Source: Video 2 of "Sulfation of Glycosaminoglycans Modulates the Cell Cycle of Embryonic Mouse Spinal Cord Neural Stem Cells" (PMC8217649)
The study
The authors ask what sulfation of glycosaminoglycans does in neural stem and progenitor cells from the spinal cord of embryonic day 15.5 wild-type mice. They use sodium chlorate, which blocks synthesis of the sulfate donor PAPS, and follow single cells by time-lapse microscopy in EGF or FGF2.

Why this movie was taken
It is one of four example movies, one per condition (EGF or FGF2, each with or without chlorate). From the file number and text, this should be EGF (20 ng/ml) plus 30 mM sodium chlorate; no label in the frames confirms it. Neurospheres were dissociated and the single cells plated on poly-D-lysine and laminin-1. Phase contrast, one field, no fluorescent markers. Images were acquired every 5 min for at least 90 h; the movie may not include every time point. No clock or scale bar is visible in the frames supplied.

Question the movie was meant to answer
How do the cells behave over several days in this condition, including their shape, movement, division, death and density?

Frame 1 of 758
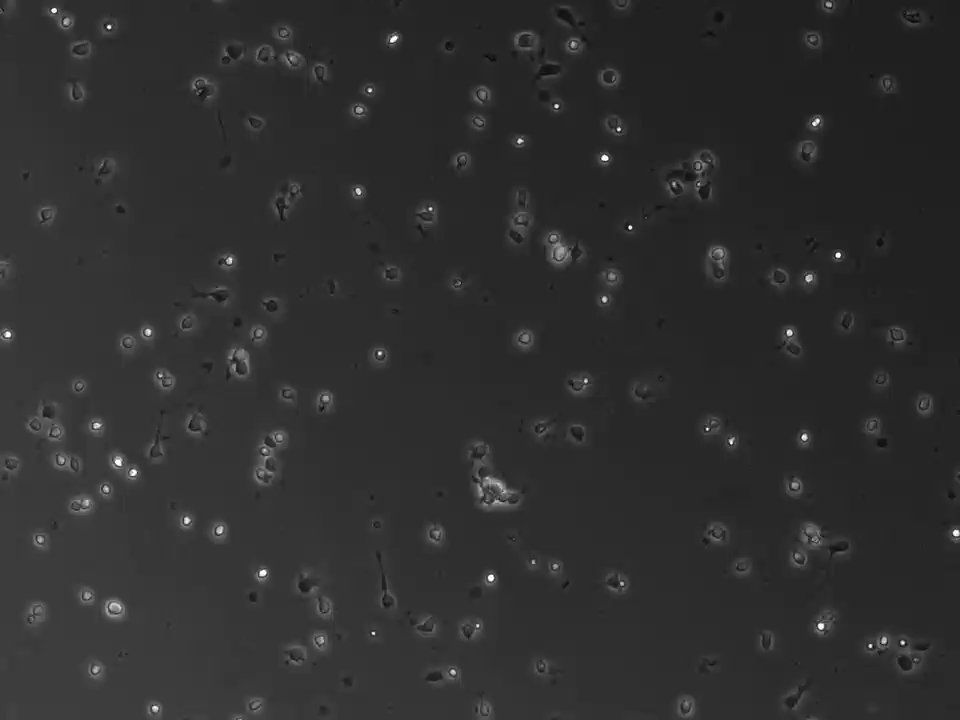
These are neural stem and progenitor cells from the embryonic mouse spinal cord, taken out of neurospheres and left to grip a coat of poly-D-lysine and laminin-1. Such cells normally bind laminin through integrins, extend processes, migrate, and round up to divide while a growth factor keeps them cycling. Their surface proteoglycans carry heparan and chondroitin sulfate chains, whose sulfate groups help present ligands to receptors. FGF2 needs heparan sulfate to signal well through its receptor, whereas EGF itself depends on it much less. If this is the EGF plus chlorate condition, as the file number suggests, PAPS is running short and newly made chains should be undersulfated, so the movie asks which behaviours survive that loss.

At the start the population is sparse and still early in attachment. Most cells are single, compact and ringed by a phase halo, so they have spread little. Others have flattened into darker, angular shapes, and a few already carry one long, thin process, showing that adhesion and polarization have begun. Small clumps are probably incompletely dissociated sphere fragments or cells that settled together. The small, very bright bodies could be loosely attached, dying or mitotic cells; one frame cannot separate these, and dissociation alone kills some cells.

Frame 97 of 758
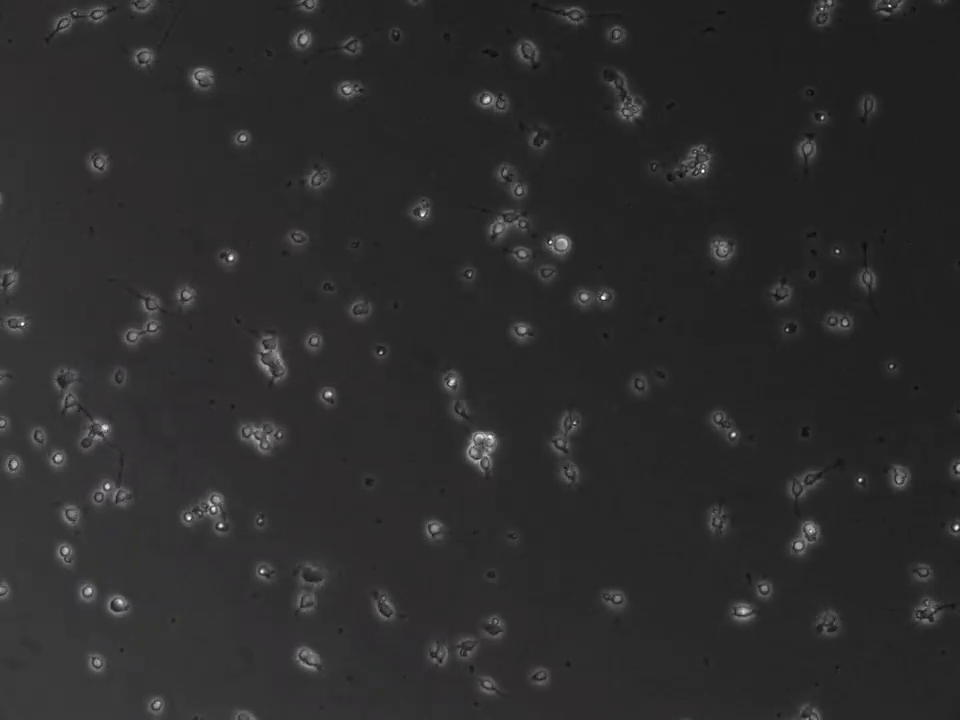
The cells are now splitting into a motile group and a stationary one, and overall density has changed little. If every 5-min time point was kept, this covers about 8 h. More cells have become slender and bipolar with thin leading and trailing processes, and some travel between neighbours, so polarization and traction on laminin are working in this condition. Many others stay compact and haloed almost where they settled, and few remain broadly flattened, so adhesion is modest.

Cells meet and stay in contact: small cells in the lower left gather into a cluster, and the central clump rounds up into a tight knot. This suggests that cell–cell adhesion competes with spreading on the substrate.

Several very bright bodies persist through most of the interval, far longer than a typical mitosis, which makes them more likely dying or poorly attached cells; others disappear. Close, equal-sized pairs could be daughters, but no division can be followed here, so proliferation remains unproven.

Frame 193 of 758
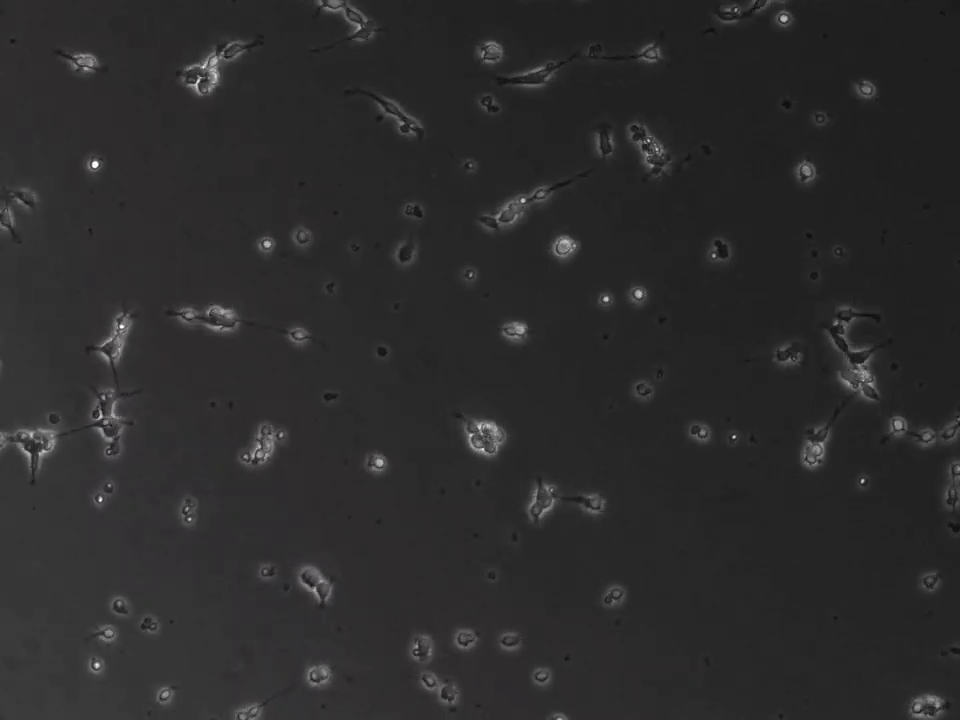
The motile cells are now assembling into chains and small networks, a faster change than in the first interval. Slender cells meet, stay attached and pull into elongated groups bridged by long processes, as at the left edge and on the right. These groups keep reshaping and moving, so contact does not stop migration. Traction on laminin and cell–cell adhesion, probably cadherin-based, are working together, and if this is the chlorate condition, neither has been lost.

Contacts are selective and reversible: a moving chain touches a compact cluster on the left, then separates and leaves it behind. The lower-left cluster I described as gathering has since broken up into a few small bodies.

Fewer isolated cells remain, mainly through joining groups, but also through death: one haloed cell right of centre has collapsed into a dark, shrunken remnant. The large round cell above centre stays round throughout, arguing against normal mitosis. I can follow no clear division, so net growth remains unproven.

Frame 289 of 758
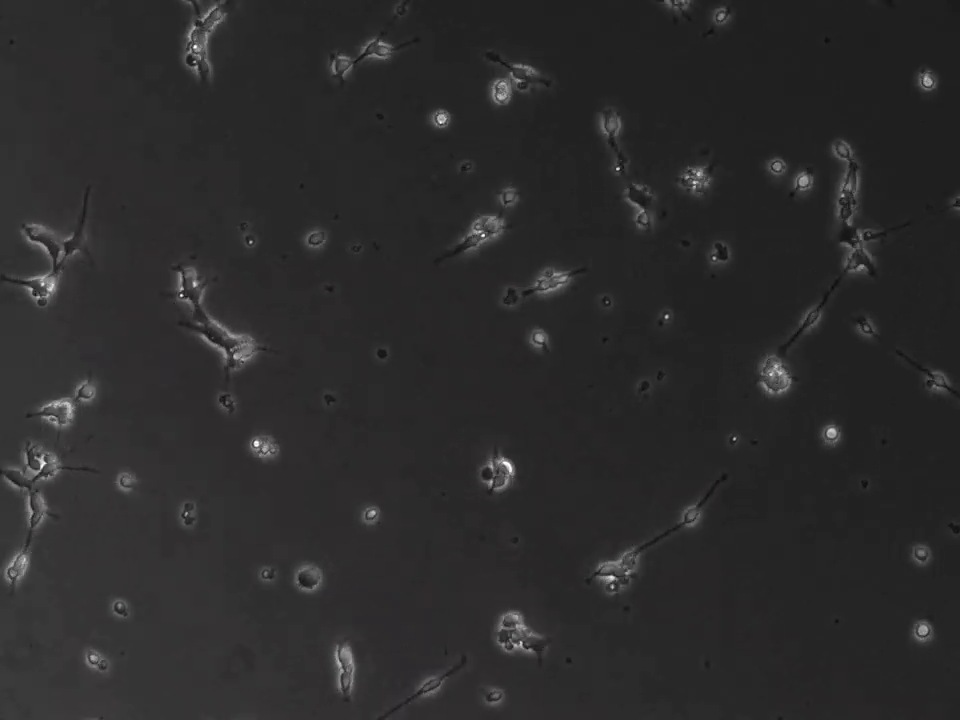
The cells are now forming and dismantling chains as fast as they migrate, so their contacts work as temporary links rather than a growing network. On the left, slender cells line up into a long cord, which then breaks into separate groups. The central knot extends and retracts processes and sheds cells, leaving a small remnant. Traction on laminin probably balances cell–cell adhesion closely enough for small shifts to reverse the outcome.

A passing chain picks up the large round cell above centre. The pair in the lower left separates: the slender partner leaves while its swollen, granular neighbour stays, perhaps failing.

Death continues: a compact cell right of centre shrinks to a faint remnant, and a nearby bright body turns dark. However, a second bright round cell beside it seems to give way to a spindle-shaped cell, so my earlier reading of bright bodies as mostly dying or poorly attached may be too broad. I can follow no division, and the field has thinned: countable cell bodies are down by about a third since the start, through death, departure and clustering that hides cells from the count.

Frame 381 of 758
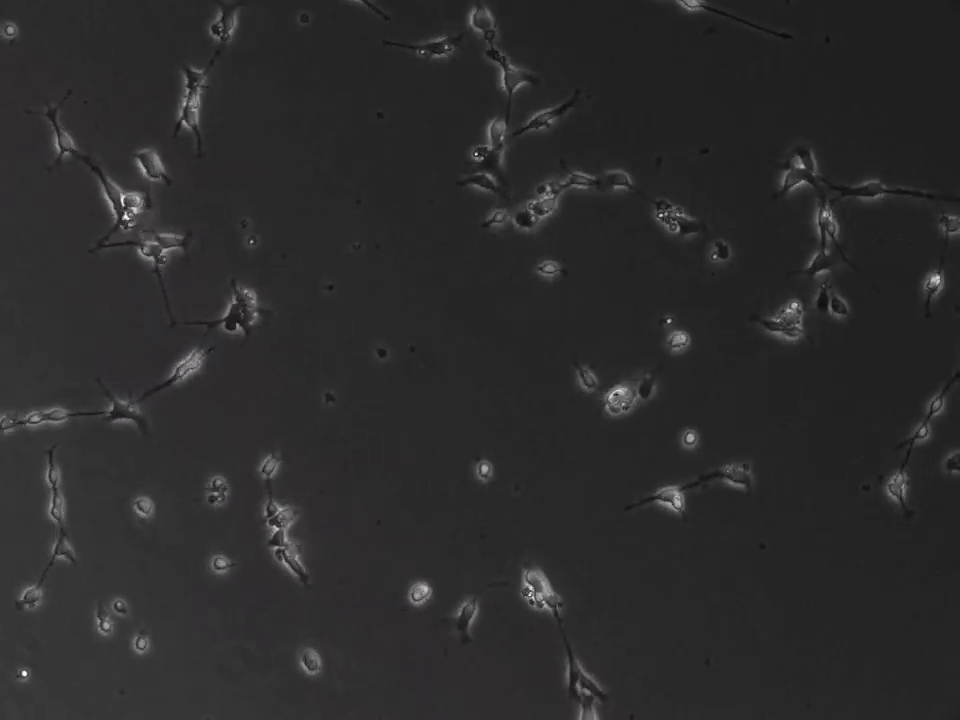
The progenitors are now building larger, branched groups, though they still remodel them continually. Slender cells link into chains on the left, at top centre and on the right, while other chains break or leave the field. The clustered cells right of centre round into a ball, spread processes, round again and spread once more, so cohesion and laminin traction keep trading dominance.

Motile cells also pick up debris: dark remnants near the centre leave their places as cells pass, and the central knot carries dark bodies along with it. Remnants to its left, out of the traffic, stay put. This is probably adhesion, though engulfment is possible.

Several compact, haloed cells on the right have gone from their long-held places, so my split into motile and stationary groups was too fixed; they may have moved off, joined others or detached. Attached cells look modestly more numerous, and division now contributes. In the lower left a bright round cell pinches into two lobes and, about 90 min later if every frame was kept, has drawn out into two slender linked cells. Above and right of the centre, another rounds against a clump of debris, splits about 30 min later and spreads as two cells.

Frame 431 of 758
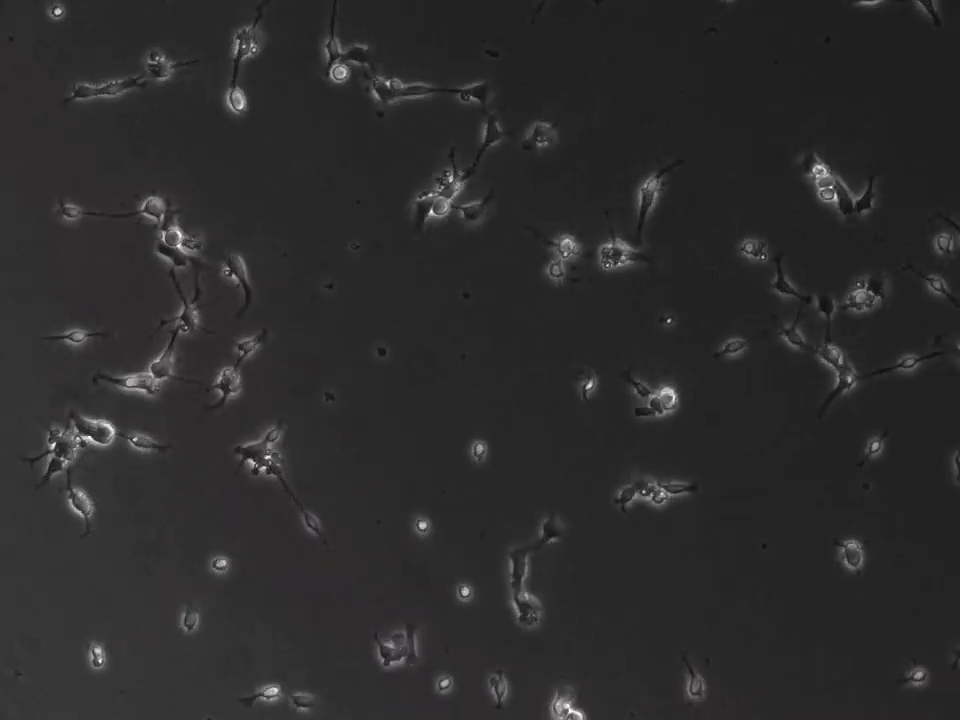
The progenitors keep exchanging neighbours, and the large network on the left shows how brief their links are: slender cells first bridge the upper group to the lower cord, then the bridge parts. The cord stretches inward before drawing back into a branched clump near the edge. Separation comes as cells pull in different directions, so contacts probably yield whenever traction exceeds adhesion. The clustered cells right of centre again spread, stretch and then compact, supporting that balance.

Some cells within or beside chains become smooth and phase-bright, and several round cells now sit in the left, top and central groups. At least one such rounding is a division: below the centre, a cell with a single process retracts it, becomes a smooth sphere, and about 30 min later, if every frame was kept, is two touching cells. These elongate, grow short processes and move apart over the next 90 min, still joined by a thin strand. Other rounding may only be a temporary loss of adhesion.

More single, short-process cells occupy the lower part of the field. Division supplies some of them, though migration probably adds others.

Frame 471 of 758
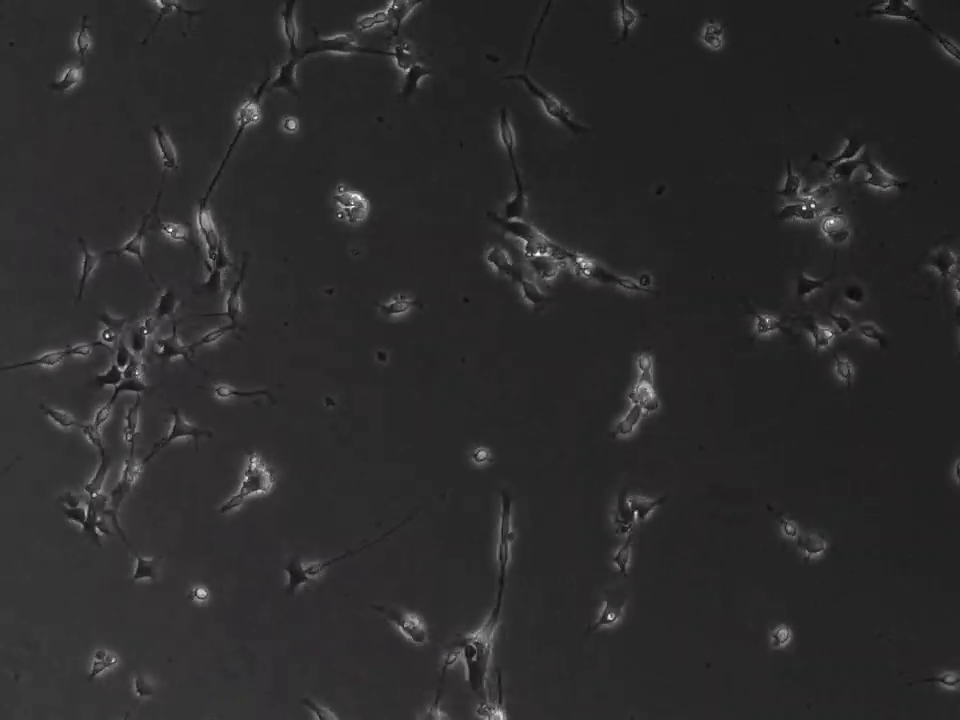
The progenitors on the left are joining into a larger meshwork, so my earlier contrast between temporary links and a growing network was too strict. The upper group first contracts into a tight ball, then spreads into many angular cells with several processes. These meet the lower cord, and a cell on a long process from the top group later bridges to them. The meshwork keeps rearranging, yet it survives as individual links change, probably because many contacts now share the load.

The same cycle works elsewhere: the central knot compacts, opens into a four-armed star, merges with the cluster to its right and appears to release one slender cell. On the right, by contrast, the chain breaks apart.

The left side shows more cells, but unpacking of the ball and immigration contribute. Division does too: a round cell in the top group becomes a bright pair and flattens within about 30 min if every frame was kept, and near the upper edge on the right a sphere splits into a doublet that stays joined. An oval, phase-bright cell in the left meshwork rounds for about 20 min and elongates again, but neighbours hide its outcome.

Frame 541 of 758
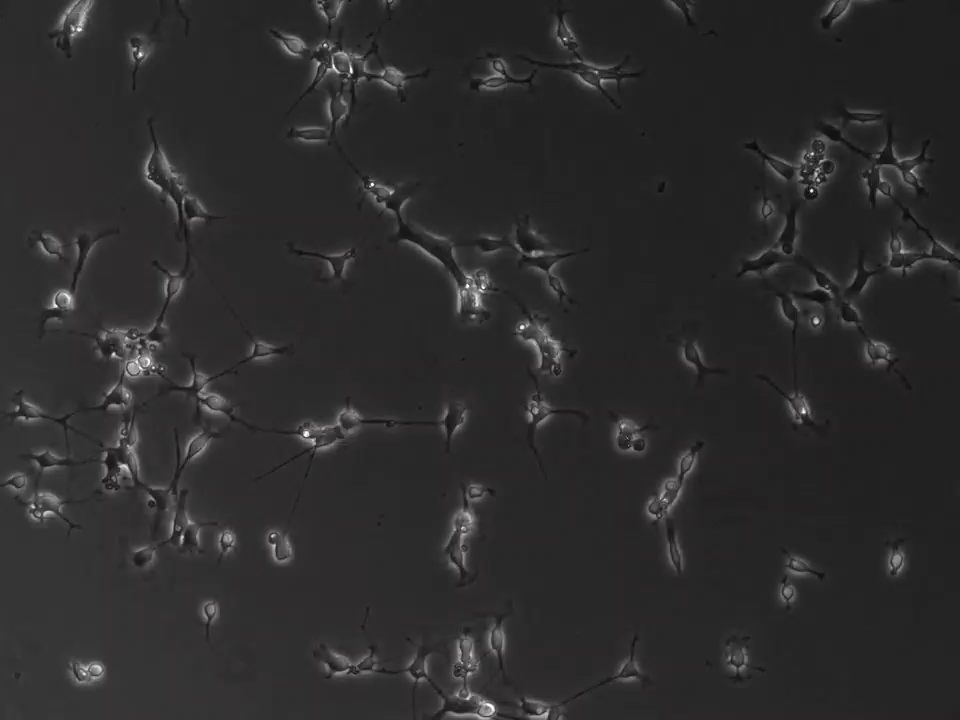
The progenitors are now bridging groups that had stayed separate. Cells from the left meshwork reach into the central gap, long processes link the top group to the central knot, and the compact right-hand clusters open into a branched network. The knot itself stretches into a cord, balls up, then reopens and splits, all within about 6 h if every frame was kept, so consolidation does not slow remodelling.

Two long-rounded cells become less isolated: the large granular one above centre elongates and seems to merge into the cord, and a small central one ends up beside a motile cell that reached it. Their roundness therefore need not have meant terminal decline.

Near the top, division can be followed from start to finish. A spindle cell pulls in both processes and becomes a sphere, is two touching cells 10 min later, and within another 20 min has flattened into separate angular daughters; these move apart with a long, taut process between them. A round cell in the left meshwork likewise becomes a close pair just before the interval ends. Attached cells are more numerous. In the right network, spreading neighbours leave behind a grape-like cluster of spheres, probably dying cells, so loss continues alongside growth.

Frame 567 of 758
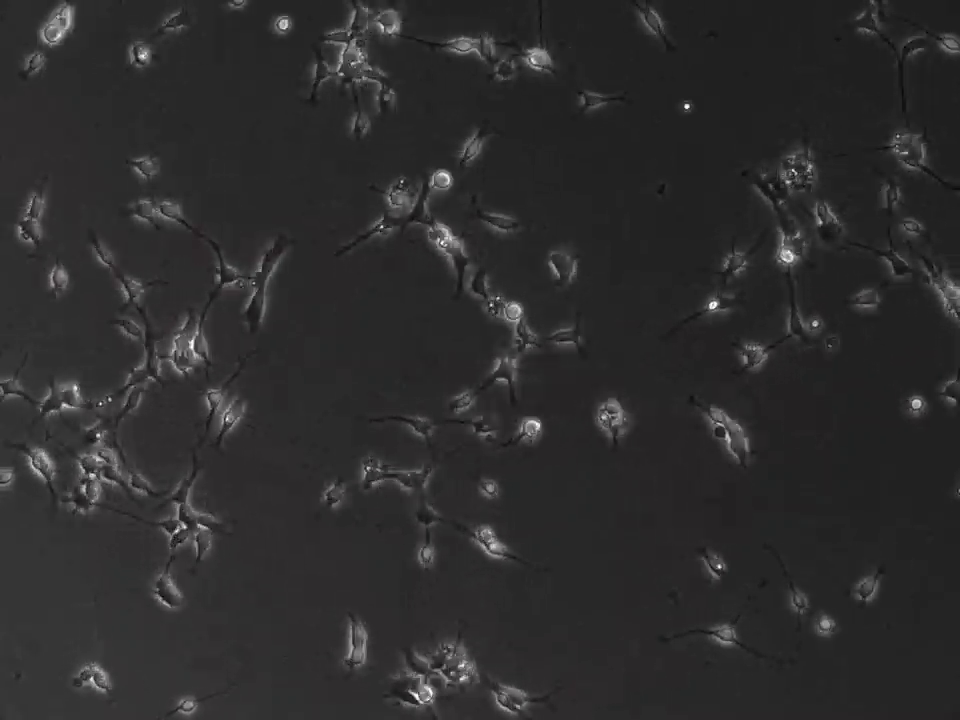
The progenitors are rounding up and recovering, which strengthens the case that some are cycling. To the right of the central cord, an attached angular cell becomes a bright, smooth sphere and stays round for about 50 min if every frame was kept, then respreads as a broad body with two parallel bright edges, as a cell finishing division might. On the left, a round cell gives way to a close pair about 20 min later, and slender cells then occupy that site. Rounding and respreading of this kind fits mitosis, when cells dismantle adhesions, though here I cannot yet separate the daughters. Several more smooth, bright round cells now sit along the central chain.

Links remain dispensable: the left meshwork loses its bridge into the central gap within the first 20 min or so, contracts, then reopens around a wide loop. The top-to-centre bridge also parts, and the thick central cord unpacks into a long, thin chain. On the right, the network condenses and then disperses, while the grape-like cluster becomes finely granular, consistent with dying cells fragmenting.

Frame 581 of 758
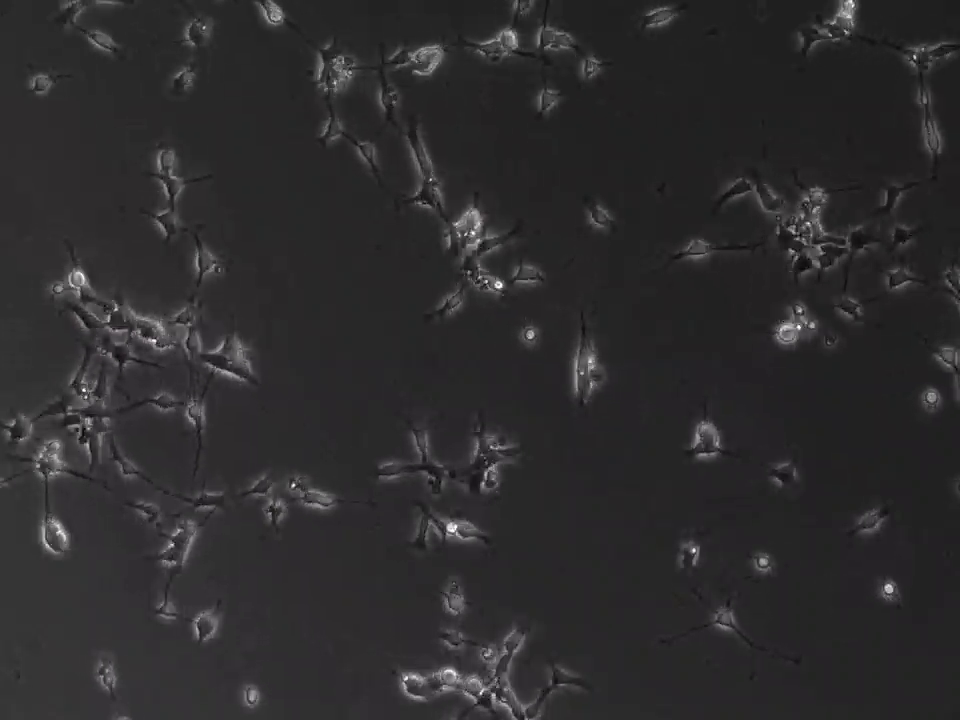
The progenitors are again trading one set of links for another, with little net change in density. The thin central chain breaks early, probably because a single file of cells has no spare contacts to share the load. Its ends contract into compact clusters, and within about 40 min, if every frame was kept, the lower one reopens its processes. Long cells from the top group then rebuild a bridge to the upper cluster. A few cells from the lower centre move left and join the meshwork. One slender cell reaches the isolated granular cell and aligns along it.

The cell that had just respread right of the central cord resolves into two, which draw apart with a thin process between them within about 40 min. Its long rounding was therefore a division. Rounding alone is still poor evidence: a fragment of the broken chain rounds up with its attached debris, then rejoins the upper cluster, apparently leaving a small bright cell behind. On the right, a long body carrying a dark remnant resolves into two separating cells without a visible rounded stage, more likely neighbours parting. Nearby, cells regather around the grape-like cluster that earlier seemed abandoned.

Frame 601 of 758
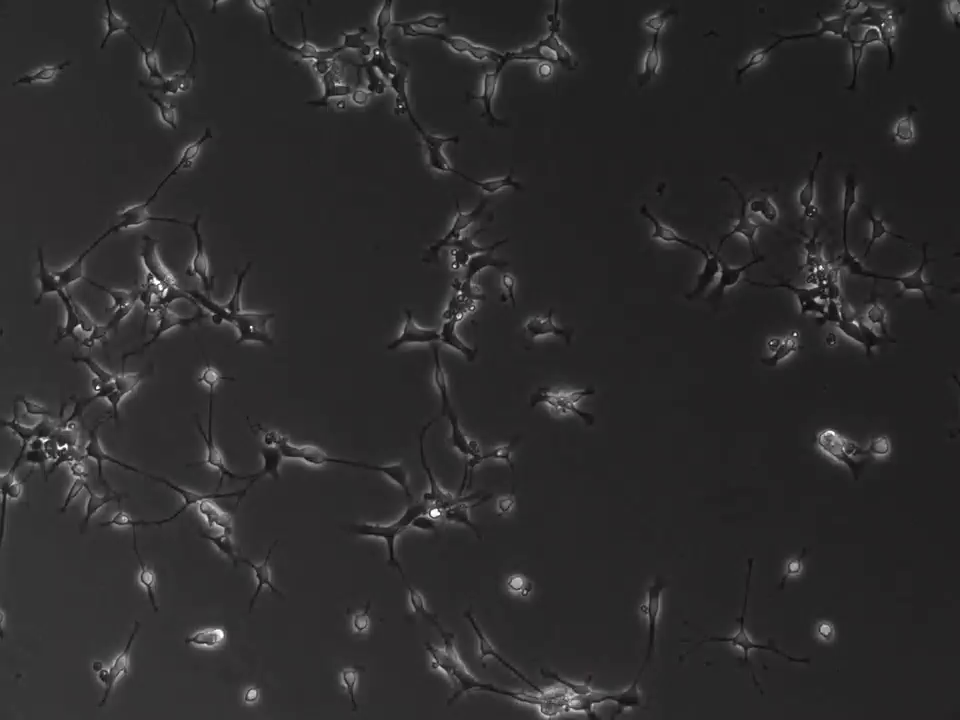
The progenitors are rerouting the network by reaching across gaps, and slender cells from the lower central group now link it to the central cluster above and nearly to the bottom group. If every frame was kept, this took about 100 min. The cell carrying debris on the left joins the central group, lets go, then reaches back toward it while connected to the meshwork, so such links form and fail within tens of minutes.

The lower left group pulls in the cell on its long process early, compacts with it, and spreads again, as does the right-hand cluster, whose cells fan out around a granular core. One slender tether in the left meshwork holds for over an hour before parting above, so my claim that thin links break for lack of spare contacts was too simple.

The granular cell below centre rounds and respreads without visibly dividing. On the right, several cells converge and briefly form a bright doublet, an ambiguous division candidate. Density shows no clear change.

